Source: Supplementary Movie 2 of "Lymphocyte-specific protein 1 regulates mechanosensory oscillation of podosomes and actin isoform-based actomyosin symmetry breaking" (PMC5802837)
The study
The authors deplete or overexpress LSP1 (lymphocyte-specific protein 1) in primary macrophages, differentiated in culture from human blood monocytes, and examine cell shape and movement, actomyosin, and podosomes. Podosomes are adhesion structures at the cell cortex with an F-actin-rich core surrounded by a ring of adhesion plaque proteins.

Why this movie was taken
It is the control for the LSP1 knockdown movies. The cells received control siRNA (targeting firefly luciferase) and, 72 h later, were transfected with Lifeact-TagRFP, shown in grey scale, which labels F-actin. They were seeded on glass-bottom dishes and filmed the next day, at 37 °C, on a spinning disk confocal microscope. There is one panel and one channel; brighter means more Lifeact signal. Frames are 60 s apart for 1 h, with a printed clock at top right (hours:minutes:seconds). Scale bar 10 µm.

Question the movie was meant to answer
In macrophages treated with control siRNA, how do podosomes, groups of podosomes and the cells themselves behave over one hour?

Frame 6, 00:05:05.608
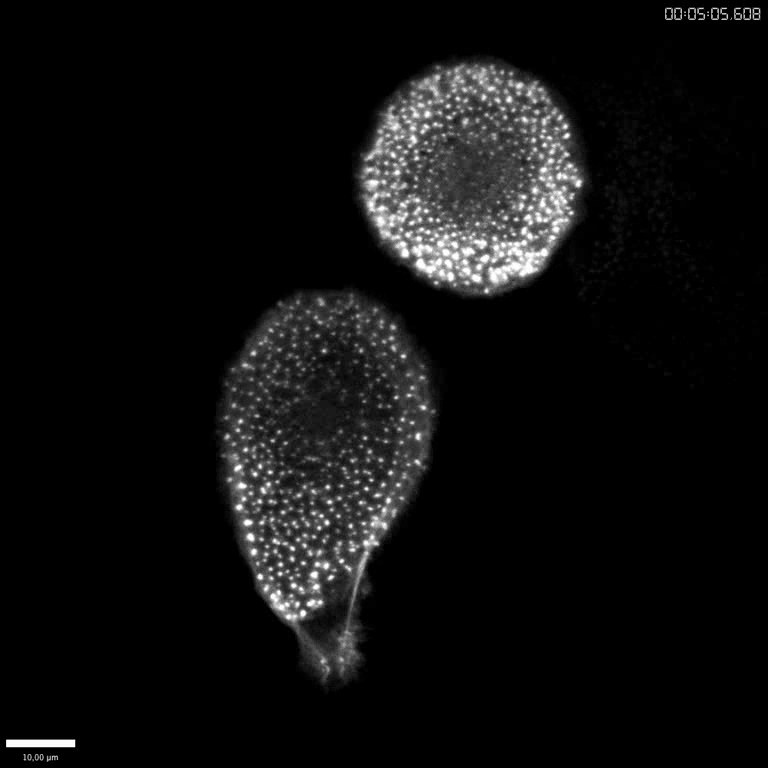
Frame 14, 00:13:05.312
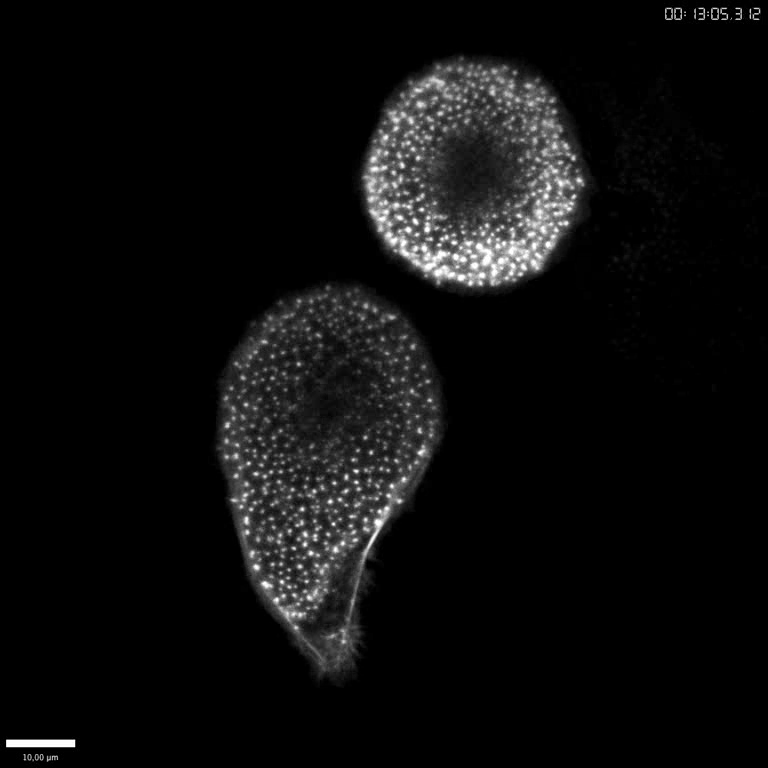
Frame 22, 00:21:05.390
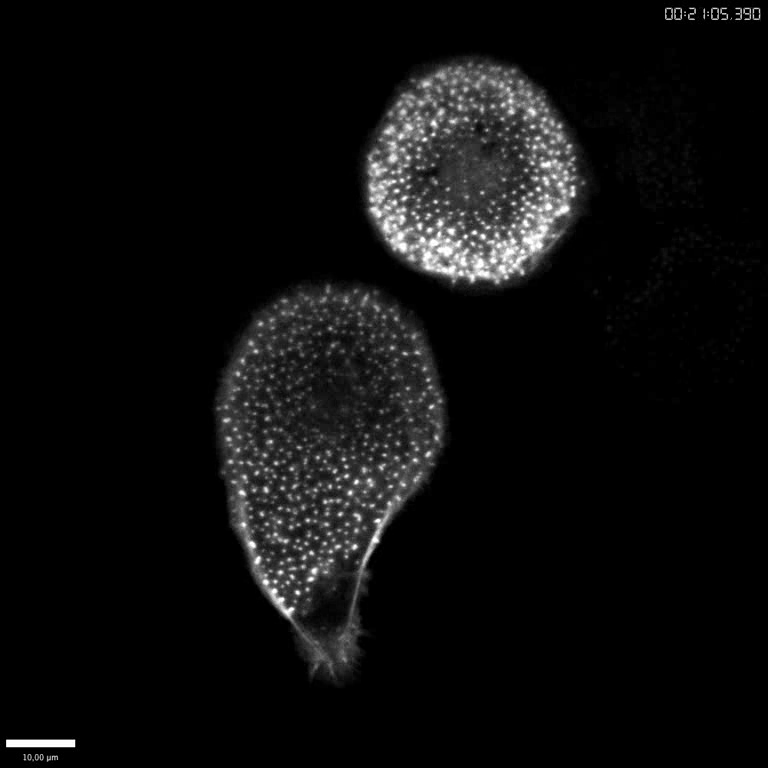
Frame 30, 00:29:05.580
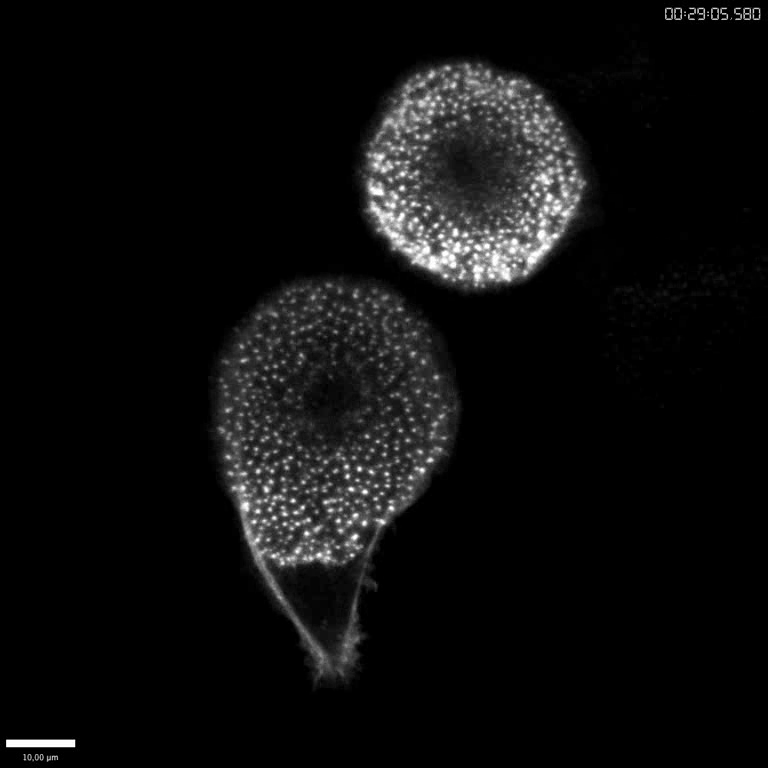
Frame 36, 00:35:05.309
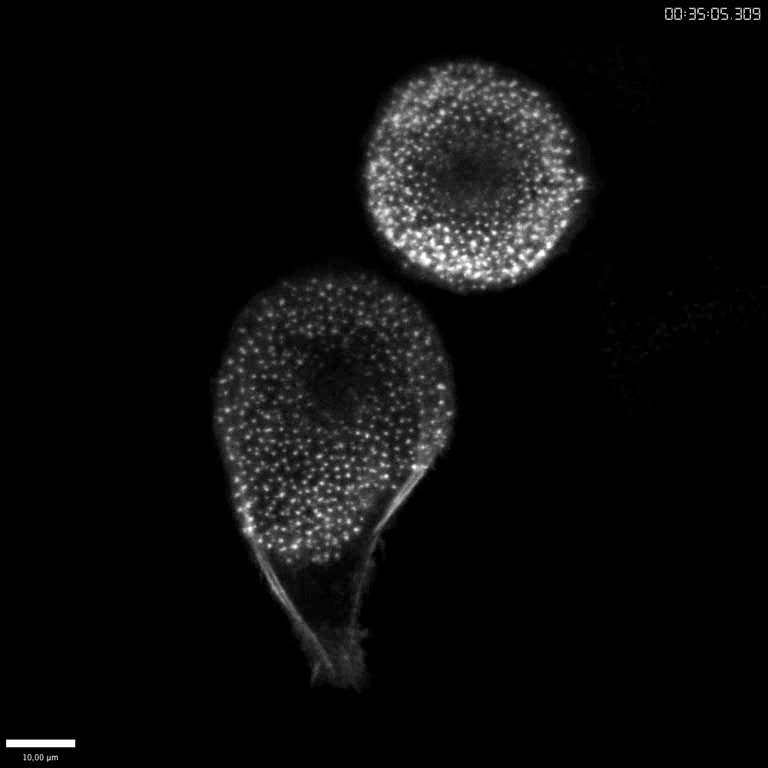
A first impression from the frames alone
Cores vanish along the convex flank within about a minute as a continuous bright actin cable appears in the same place. Frames show a bright band with cores lined up along it at 20-21 min, then a smooth, very bright cable and a core-free strip at 22 min, followed by withdrawal of the field from the whole tail. Single podosomes are known to turn over in minutes, so near-simultaneous loss over several micrometres looks like a coordinated local switch rather than independent turnover. Inference: core or radial-filament actin may be rebundled into the cable, or a myosin pulse may dissolve the cores; the cores could also be swept inward.

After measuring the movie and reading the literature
A podosome patch vanishes beside a forming cable
In one minute of one movie, a crawling human macrophage lost a patch of its actin-rich adhesion dots at the base of its tail while a bright actin cable smoothed out along the edge beside it; what caused the two to coincide was not tested.

A macrophage crawling away from its tail must take down the podosomes behind it. The paper describes dissolution at the back and formation at the front, using this cell. Is one step of that retreat a coordinated event tied to an actin cable?

What could not be tested comes first. Myosin, adhesion proteins and tension were not imaged in this cell, there is no second control movie, and frames are a minute apart. A general link between cable and loss was tested and not found: of 13 cable episodes scored along the flanks, 3 were followed by marked core loss, and two of those are this one event.

The event itself is real: one event, in one cell. Between frames 22 and 23 a patch about 4 by 6 µm at the left base of the tail went from 14 cores to 4 and did not refill. Ten of 16 cores in the tail box lost their partner, against 17% per step before; a looser matching gives fewer, five unmatched. It was the strongest lasting loss in the hour. Cores were not swept inward: neighbours hardly moved and the zone ahead gained none. The edge beside them became a smooth band, drawn in by about 1.4 µm, and faded within minutes. The right half of the tail was already empty.

So a concerted loss is supported and independent turnover unlikely. Rebundling of core actin into the cable is not supported: the interior lost about six times what the edge strip gained. Cables alone do not remove podosomes: right-flank cables at frames 12-13 and 35-39 sat beside nearly unchanged fields.

Other movies help only in part. In LSP1-knockdown Movie 3 one lobe fell from 219 cores to 21 in three minutes as the edge brightened and then dimmed; a second loss is ambiguous. In Movie 5 edge supervillin rose mainly after podosomes vanished, and was high later without loss. Movie 4 shows faint arcs and gradual clearing.

I favour a short contractile episode, at about even odds, because the band brightened a minute or two early and the authors link myosin activity to rear dissolution. The main rival is that adhesion fails first and the freed edge becomes taut; the weak left-flank lag and Movie 5 fit that order better.

The nearest opened papers are the source and PMC5062568, which report rear dissolution and myosin-dependent coordination. What remains new is the one-minute patch loss beside a smoothing cable: a new case of a known kind. Lifeact with myosin light chain at 2-5 s per frame would decide the order.

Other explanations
1. Adhesion loss first; the freed edge then becomes taut (about 30%). For: edge moves in with and after the loss; left-flank lag and Movie 5 order fit it. Against: the band already brightens at frames 21-22, although crowded cores contribute to that.
2. Core actin rebundled into the cable (about 8%). For: same place and time; the outermost row merges with the cable. Against: at the step the interior lost about 32k intensity units, the edge strip gained about 5k, and the total fell 345k to 318k, then 264k at frame 25. One confocal plane is not actin mass, so a small transfer is not excluded.
3. Focus change or local lift-off hiding cores (about 6%). For: single plane, raised mid-field mismatch at this step. Against: neighbouring cores and tail tip stay sharp; no return in 38 min.
4. Independent turnover (about 3%). Against: 10 of 16 against a 17% baseline; but the event was chosen after the fact from 60 steps.
5. Cores swept inward (about 3%). Against: stationary neighbours, no gain ahead.

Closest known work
Nearest: PMC5802837 (source; passages and figures opened). Same: this movie, rear podosome dissolution, myosin/supervillin proposed as cause. Left as new: one patch lost within a minute beside a smoothing flank cable.
PMC5062568 (passages opened): dendritic-cell clusters move by formation at the front and dissolution at the rear, implying coordination; F-actin flow needs myosin IIA. Differs: no flank cable or one-minute patch loss in the passages read.
PMC3718327 (passages opened): stress-fibre review, trailing-edge ventral fibres; says leucocytes do not assemble stress fibres, so only loosely comparable.
Abstract openings only, not opened: PMC10202956 (coordinated podosome oscillation waves), PMC4179490 (podosome disassembly in dendritic cells), PMC6915307 (podosome to focal adhesion switch), PMC5765046 (rosette fission). The 2012 supervillin paper cited by the source was not found or read.

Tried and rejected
Duplicate frames and saturation: rejected. Inward sweep: rejected. Transfer of core actin to cable: not supported. General cable-loss coupling: failed; 3 of 13 episode bins, two from the same event. Raw unmatched fraction: unspecific, 23 frames of the main movie had a neighbourhood at or above 0.6, so the lasting-loss screen replaced it. That screen also gave 1-6 hits at each of 13 other steps, some at the tail-field rear (e.g. 40, 42, 50, 52, 56); whether cables accompanied these was not tested. Movie 3, first loss (139 to 94 cores, frames 14-15): median edge rose 56 to 72-75.5 but the 20th percentile did not clearly change (37, 36, 42), and the field partly moved inward, so it is ambiguous. Movie 5: the edge ring follows the retracting green mask, so its rise may be partly geometric; LSP1 at the edge did not change with the loss (110-120). Searches found no direct precedent but cover open papers' titles and abstracts only.

